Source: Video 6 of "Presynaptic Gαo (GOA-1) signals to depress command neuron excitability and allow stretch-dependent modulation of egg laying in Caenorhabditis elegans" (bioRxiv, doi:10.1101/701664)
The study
The authors alter signalling by the G protein Gαo (GOA-1) with mutants and cell-specific transgenes, and measure calcium activity, membrane potential and egg-laying behaviour in adult C. elegans hermaphrodites.

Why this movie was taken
It shows the vulval muscles, the egg-laying muscles that receive synapses from the HSN neurons, in a goa-1(n1134) mutant (partial loss of Gαo function), for comparison with a wild-type movie. The adult, about 24 h after late L4, moves freely between a coverslip and agar. The vulval muscles express GCaMP5 (calcium sensor) and mCherry (reference). Colour shows the GCaMP5:mCherry ratio, red high calcium and blue low, over a grey image of the worm. Head right, tail left, according to the caption. The caption places the recording during an egg-laying active state. The movie opens with a title card; a colour bar is at the right. Confocal recording at about 20 frames per s; playback speed and scale are not stated. Stage and focus were adjusted by hand.

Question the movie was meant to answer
What does calcium activity in the vulval muscles look like in this mutant, when and where does it change, and how does it relate to any egg release?

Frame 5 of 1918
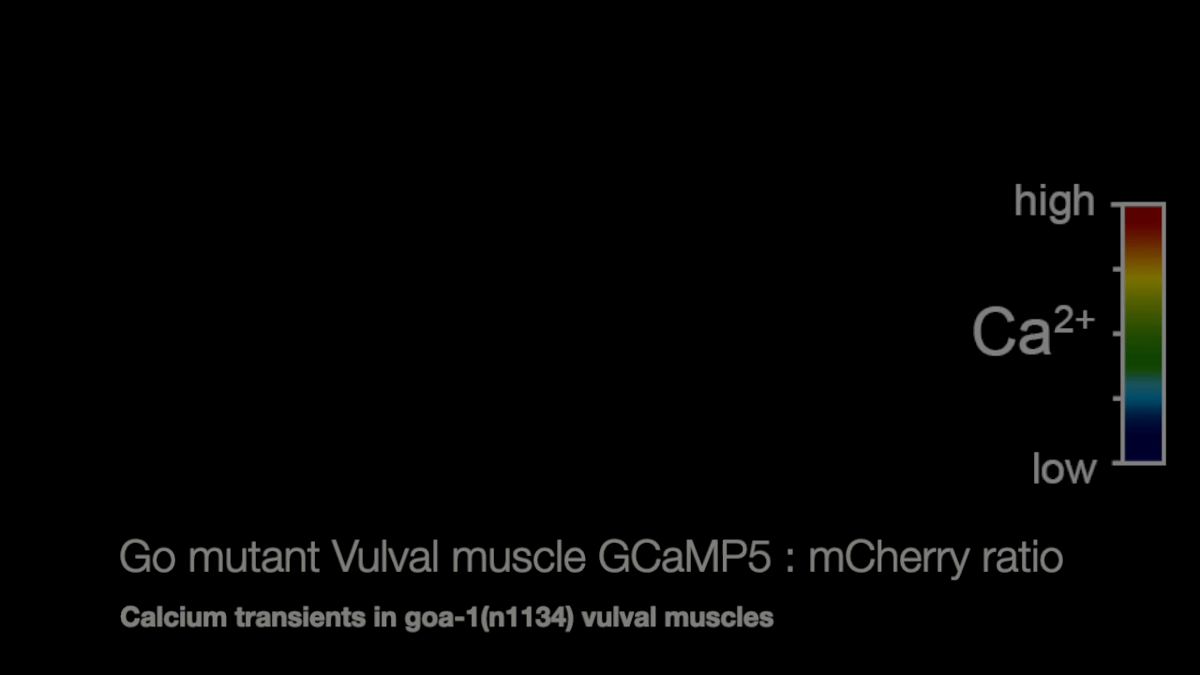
The system is the egg-laying motor of an adult *C. elegans* hermaphrodite: vm1 and vm2 vulval muscles, arranged as anterior and posterior groups around the vulva, which pull the slit open so an egg can leave the uterus. From earlier work, HSN neurons synapse on the vm2 muscle arms and release serotonin and neuropeptides that make the muscles more excitable, while VC neurons add cholinergic input and egg accumulation in the uterus promotes activity. Wild-type worms stay quiet for roughly 20 minutes, with small local twitches, then enter active states of a few minutes, when calcium rises strongly through both muscle groups and eggs come out. Gαo (GOA-1) restrains this circuit, in large part by inhibiting HSN, so its partial loss in n1134 should favour frequent, coordinated transients, probably with few eggs stored because they are laid early. The GCaMP5:mCherry ratio reports muscle calcium while correcting for much of the movement and focus change in a crawling worm. The muscles' state is still unknown: this frame holds only the title card and calcium scale, with no worm in view. The tests to come are whether calcium rises in one muscle group or both, how often, and whether an egg follows.

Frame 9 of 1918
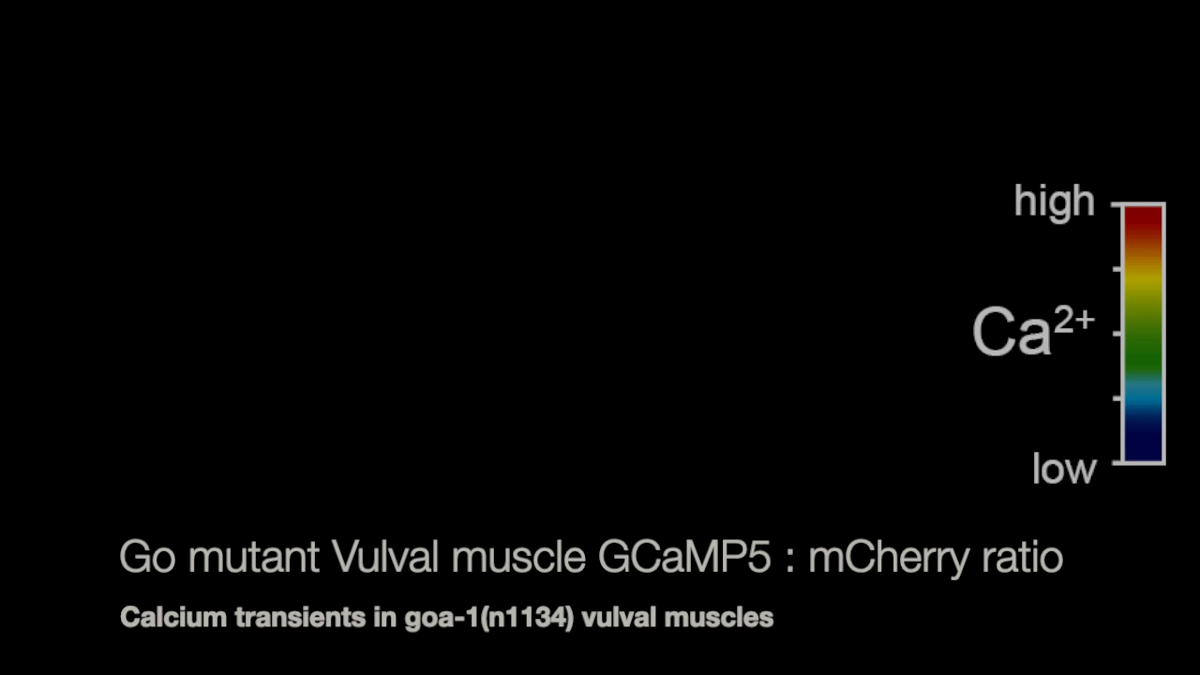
The vulval muscles are still out of view, so this interval says nothing yet about their calcium: the title card and calcium scale only fade in, and that brightening is not a GCaMP5 signal. The muscles' resting level, the timing of any transients and the number of eggs held in the uterus all remain unknown. When the worm appears, the first useful reading will be the baseline ratio between transients. If weak Gαo signalling leaves the muscles, or the HSN neurons driving them, more depolarised, transients should probably recur at short intervals. A raised baseline is possible too, but a ratio scaled from low to high without numbers will allow only comparisons within this movie, not an absolute calcium level or a direct match to wild type.

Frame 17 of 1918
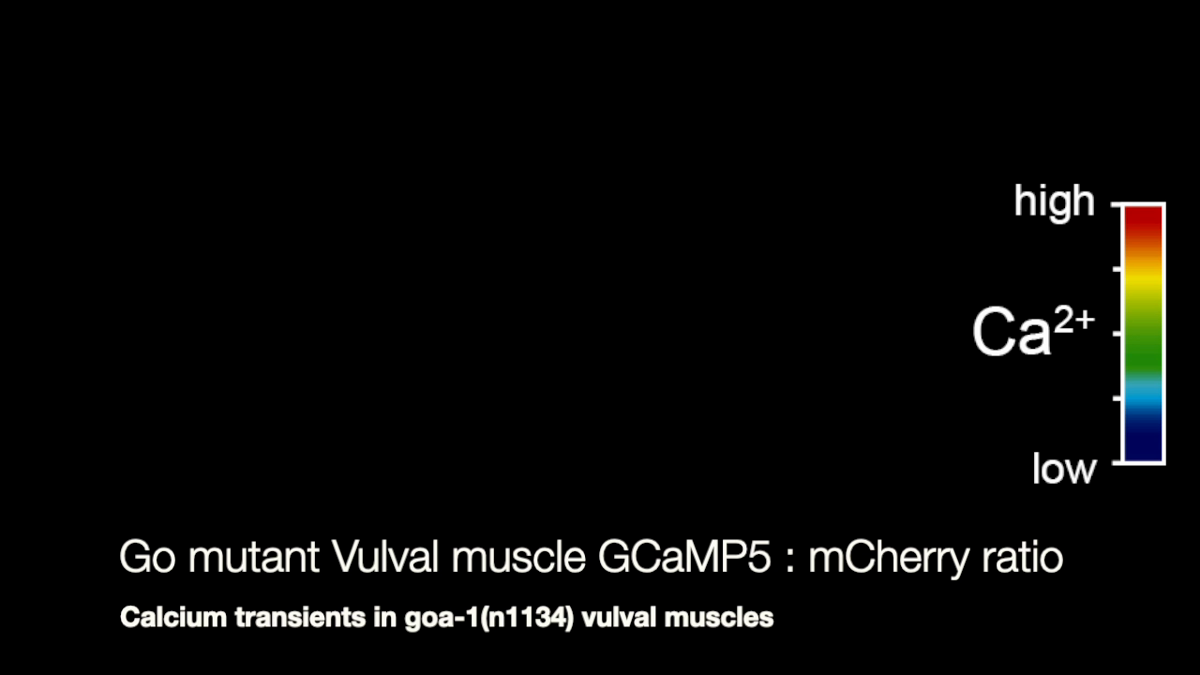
The vulval muscles have still not been shown: the title card has only finished fading in, so nothing can yet be said about their calcium or about egg release. When the worm appears, the distinction to make is between a local twitch, with the GCaMP5:mCherry ratio rising in only the anterior or posterior muscles, and a coordinated transient that reaches both groups. In wild-type animals, earlier work found that coordinated transients are the ones strong enough to open the vulva, yet not every one expels an egg, since an egg must also be positioned in the uterus above the opening. In this mutant, weak Gαo inhibition could therefore probably produce many coordinated contractions with few eggs released, simply because early laying leaves the uterus nearly empty.

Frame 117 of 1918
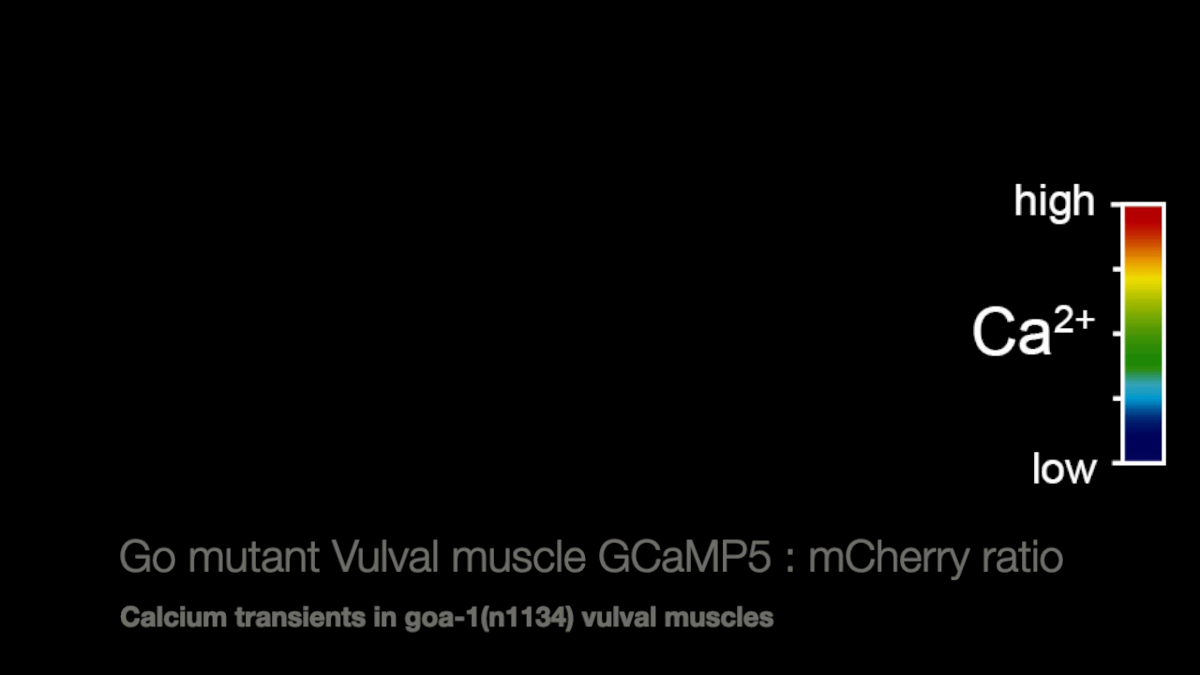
The vulval muscles are still not in view: the title card is only fading out, so this interval shows no calcium change and no egg release, and the earlier predictions stand untested. One limit is worth setting before the worm appears. From genetic work, n1134 alters the start of GOA-1, and the remaining protein probably lacks the N-terminal lipid anchor that holds Gαo at the membrane, so inhibition is weakened rather than abolished. Because the mutation affects every cell, frequent muscle transients here could come from HSN releasing more transmitter, from changes in other neurons, or from the muscles themselves. The muscle GCaMP5:mCherry ratio reports the circuit's output and cannot separate these sources; that takes the cell-specific transgenes and HSN recordings.

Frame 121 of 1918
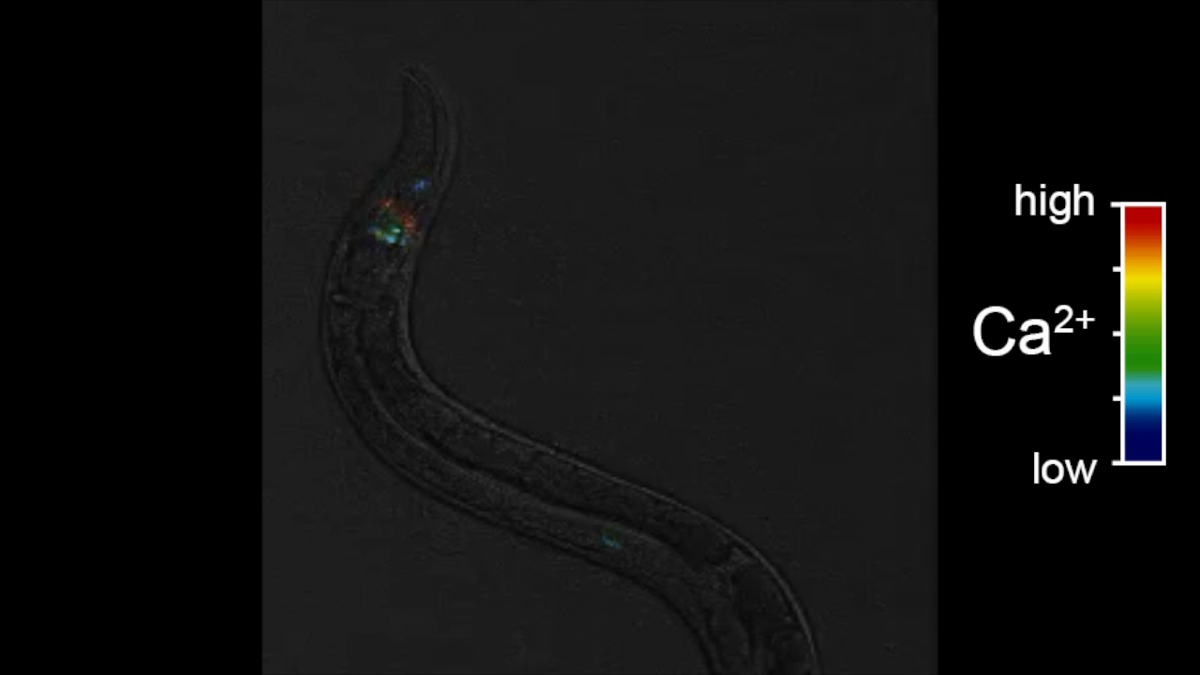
The vulval muscles are still out of view, so their resting calcium cannot yet be read; what has come in is the front part of the worm. The visible tip is blunt and rounded rather than drawn out into the whip of an adult hermaphrodite tail, so it is probably the head, and the caption's head-right placement does not hold at this moment as the freely moving animal turns.

The strongest and highest-ratio signal is a cluster of small spots less than two body widths behind this tip, far from midbody. It is probably transgene expression in head cells, perhaps neurons near the nerve ring, and should not be counted as egg-laying activity. A second, faint patch with a low to intermediate ratio lies farther back along the body. It is a single small spot, not a pair of muscle groups facing each other across a slit, so it is probably another labelled cell and not the vulval muscles.

No egg is seen outside the worm, and stored eggs cannot be counted. This single view says nothing about whether reduced Gαo changes resting calcium.

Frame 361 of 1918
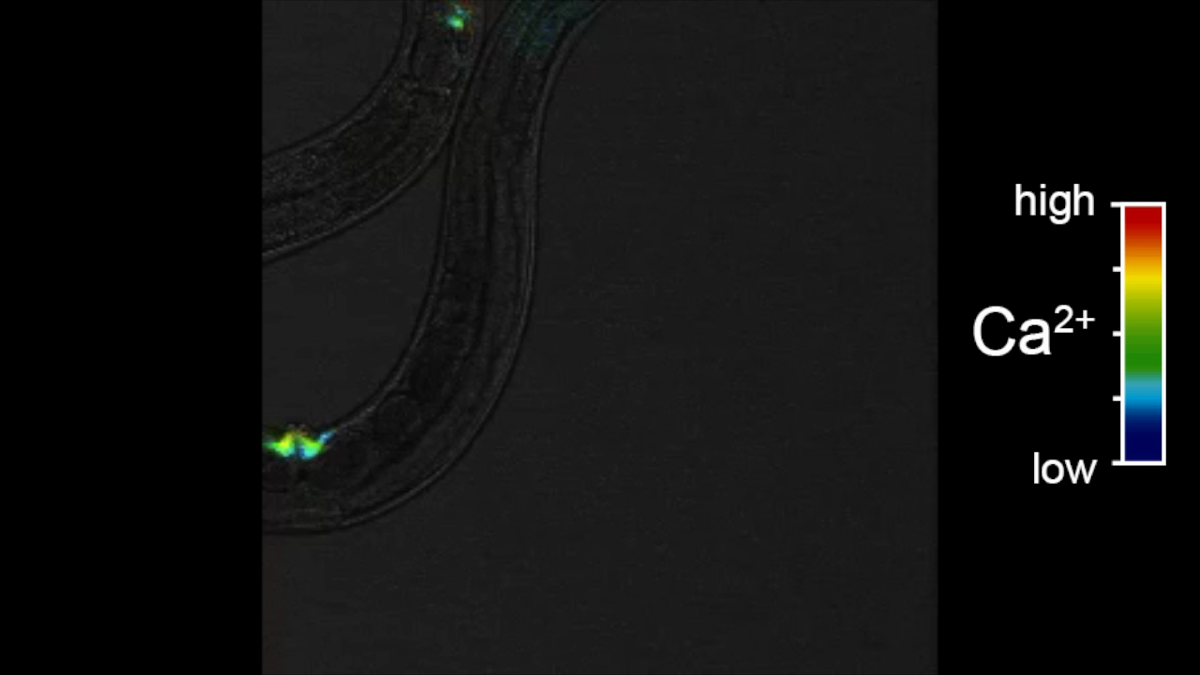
Both vulval muscle groups fire a brief transient together and are already relaxing, without laying an egg. Soon after they come into view, the posterior group alone gives a weak twitch that is gone by frame 153. Both groups then stay at a low, nearly equal ratio for many frames. From about frame 321 calcium rises near the slit in the anterior group, the posterior group follows about 15 frames later, and both peak at a high ratio around frame 341. By frame 361 they are only intermediate and falling.

The transient comes as the worm crawls forward and carries the vulva onto the inside of a bend. On the outside of an earlier bend the muscles are drawn out and the ratio stays at its floor. In wild type, earlier work linked vulval muscle activity to body bends (PMC5142809), so locomotor input may time this rise on top of muscle excitability that weak Gαo probably raises, perhaps through HSN. An inside bend alone is insufficient, since earlier ones passed at a low ratio. No egg is seen leaving while the muscles are in view.

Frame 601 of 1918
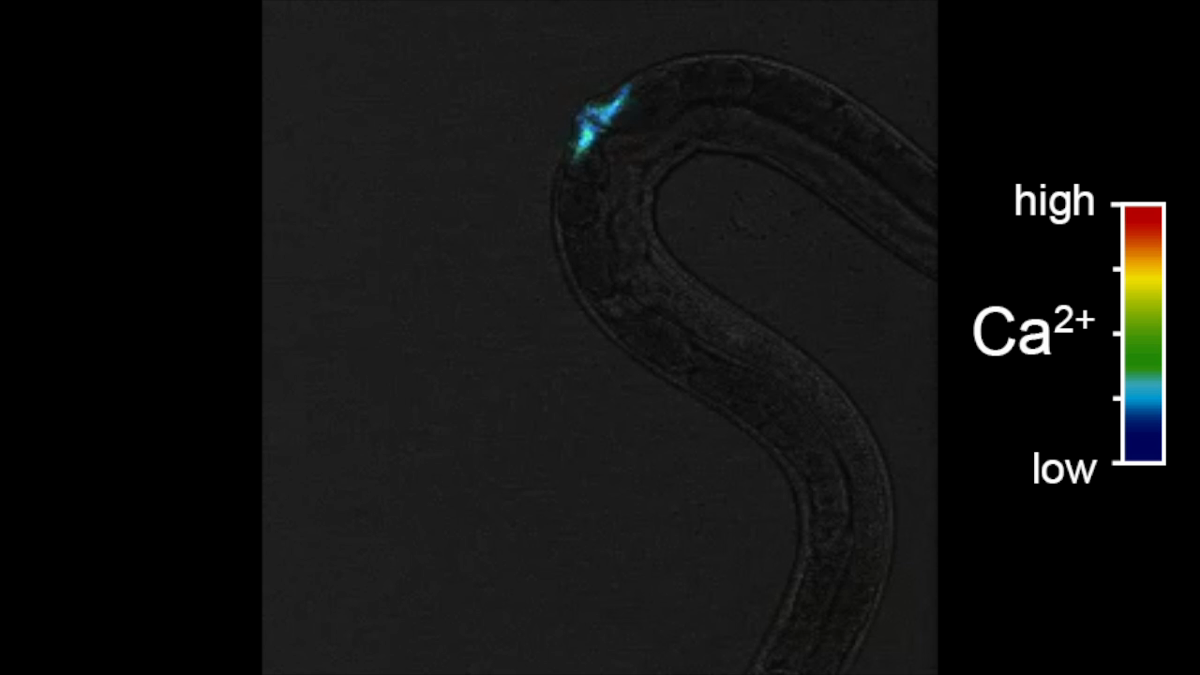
The vulval muscles relax fully, fire a second brief transient in both groups and relax again, in step with body bending, and no egg leaves. The remaining calcium drops to low by about frame 370, and it stays at its floor while the vulva lies on the outside of a bend and the muscles are drawn out. From frame 469, as the worm backs up and this region passes from the outside of one bend toward the inside of the next, the posterior group rises first. The anterior group joins about 16 frames later, and both reach an intermediate to high ratio. They fade to low by about frame 515, and stay there as the vulva returns to the outside.

This second rise supports the link to bends: the muscles probably stay excitable, and input timed to locomotion, muscle shortening or both may trigger activity. It comes during backing, whereas the previous one came during forward crawling, so the phase of the bend seems to matter more than the direction of travel. The leading group also changes, so neither side is a fixed pacemaker. With Gαo weakened, stronger HSN drive may favour such recurrence, but this movie alone cannot show that. Without an egg leaving, these look like unproductive twitches.

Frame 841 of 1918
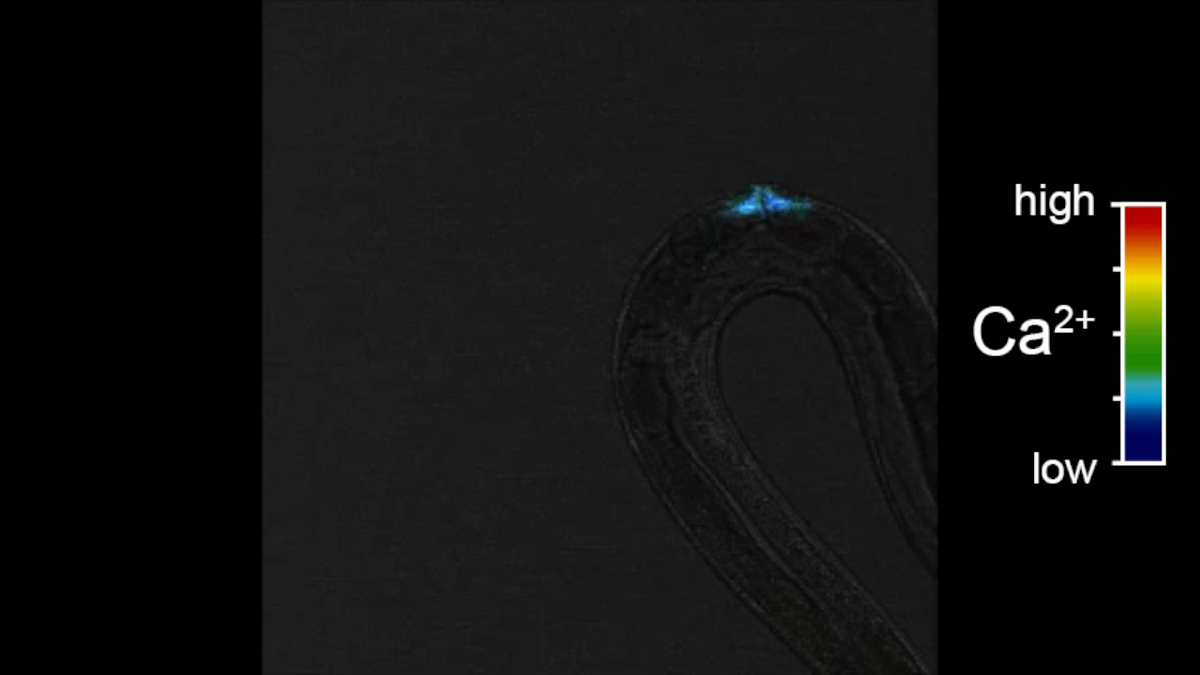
The vulval muscles make a brief one-sided twitch, then a stronger rise in both groups, and end near their lowest ratio. The twitch, about 20 frames long, reaches an intermediate to high ratio only in the posterior group while the vulva lies on the outside of a bend, so local activation does not need an inside bend. From about frame 685, as the worm backs up and the vulva leaves the outside of the bend, the posterior group fires again. The anterior group joins about 12 frames later, and both reach high ratios as the vulva comes to the inside. The posterior group is stronger and lasts longer. On a later inside bend both are already low. Bending therefore probably biases when already excitable muscles fire without dictating it; HSN drive released by weak Gαo is one possible source of that excitability.

No egg is seen leaving, though the vulva is briefly out of view, so the visible activity still looks unproductive. The whip-like tail and the labelled spots, probably head cells, lie at opposite ends of the worm, which fixes the anterior and posterior labels.

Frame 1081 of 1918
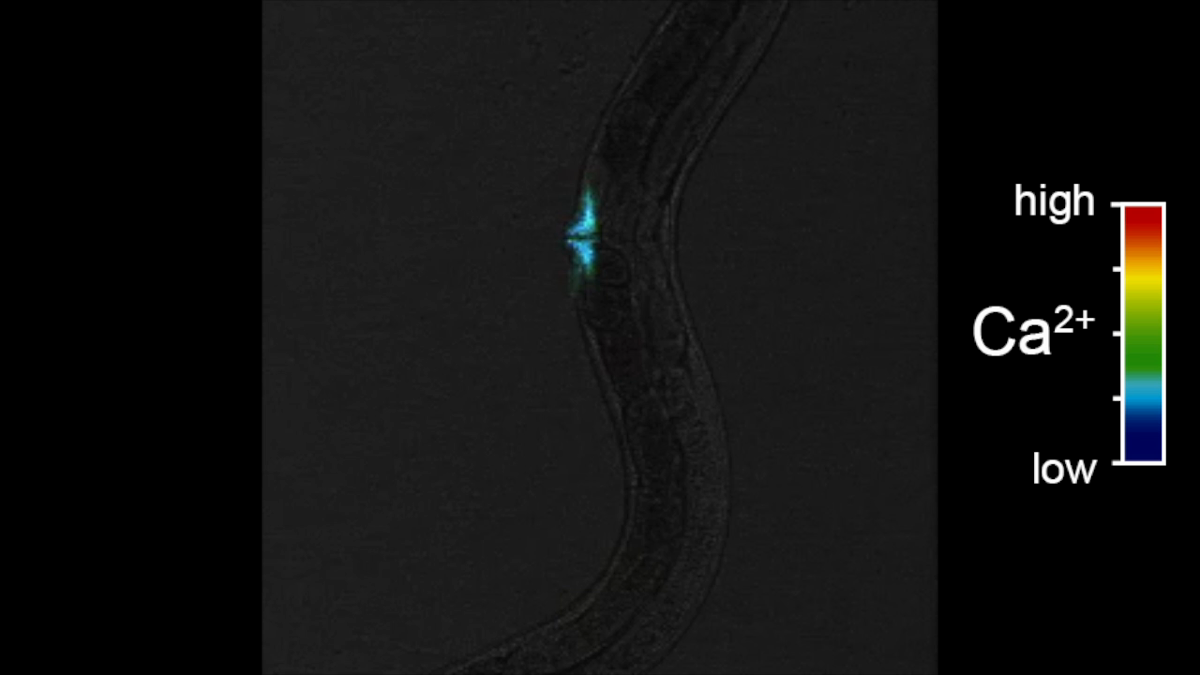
The vulval muscles now fire their strongest coordinated transient so far, and an egg is laid. It builds in two steps. From their floor, both groups first rise to a high ratio near the slit around frames 853–877, as the worm backs up and the vulva slides off the outside of a bend. They relax partly as the worm moves forward again and the vulva recrosses the outside. From about frame 893 both climb together to the top of the scale as the vulva leaves the outside of that bend, and now the whole of each group is high, not only the part near the slit.

By frame 925 the muscles are two compact patches with a gap between them and an oval, probably the egg, lying at the gap, as expected if contraction pulls the slit open. By frame 929 the egg is outside; it is left behind tailward as the worm crawls forward.

Calcium stays at the top for about 25 frames after release, then falls symmetrically to low by about frame 1005. In wild type, egg-laying transients also begin earlier in the bend cycle than twitches do, with the ventral muscles still relaxed (PMC5142809). HSN drive, stronger input at the vm2 synapses and uterine stretch may together recruit both groups, though this movie cannot separate them. Oval outlines beside the vulva probably mark eggs still in the uterus.

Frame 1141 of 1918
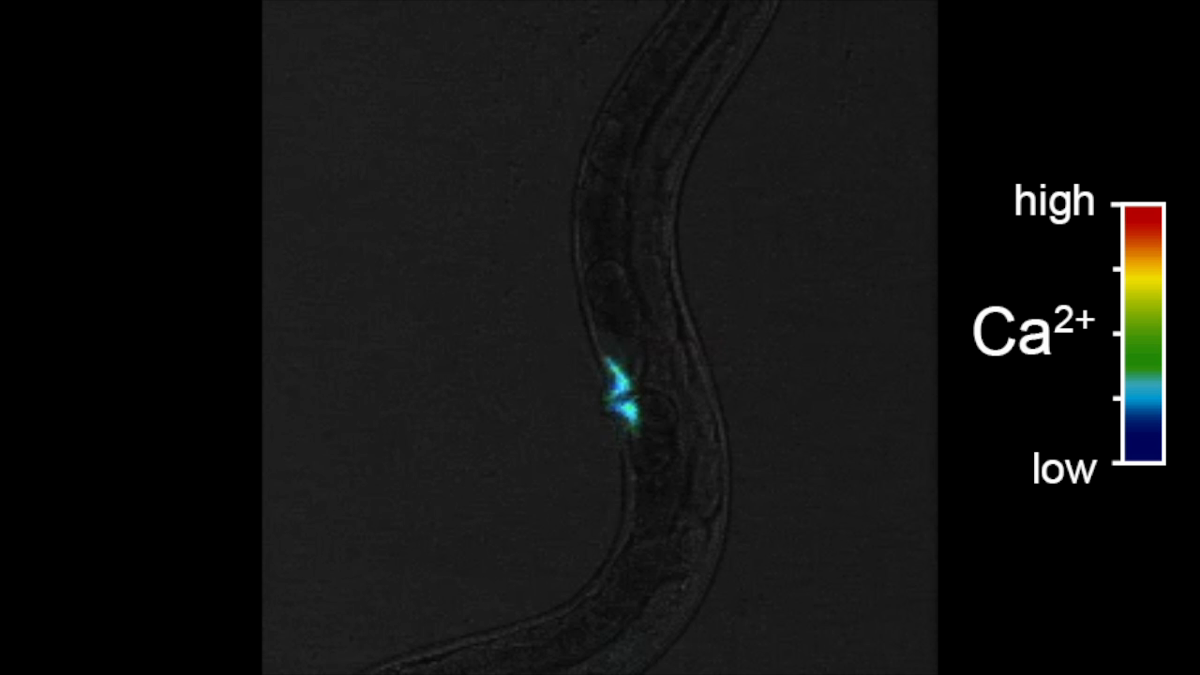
The vulval muscles stay relaxed after the egg is released. Both groups hold an equally low ratio while the vulva lies on the outside of a shallow bend, and the ratio does not rise as the worm crawls forward and carries the vulva to the straighter stretch leading toward the inside of the next bend. By about frame 1125 the animal has almost stopped. If locomotor input is going to recruit the muscles again, calcium should climb when the worm moves on and this side shortens.

The muscles' return to low calcium between events suggests that weak Gαo does not hold them continuously contracted here; if HSN drive is heightened, it probably raises the chance of firing instead. Oval outlines on both sides of the vulva, one close beside it, are probably eggs still in the uterus. If so, lack of eggs does not explain the pause, and no second egg leaves here.

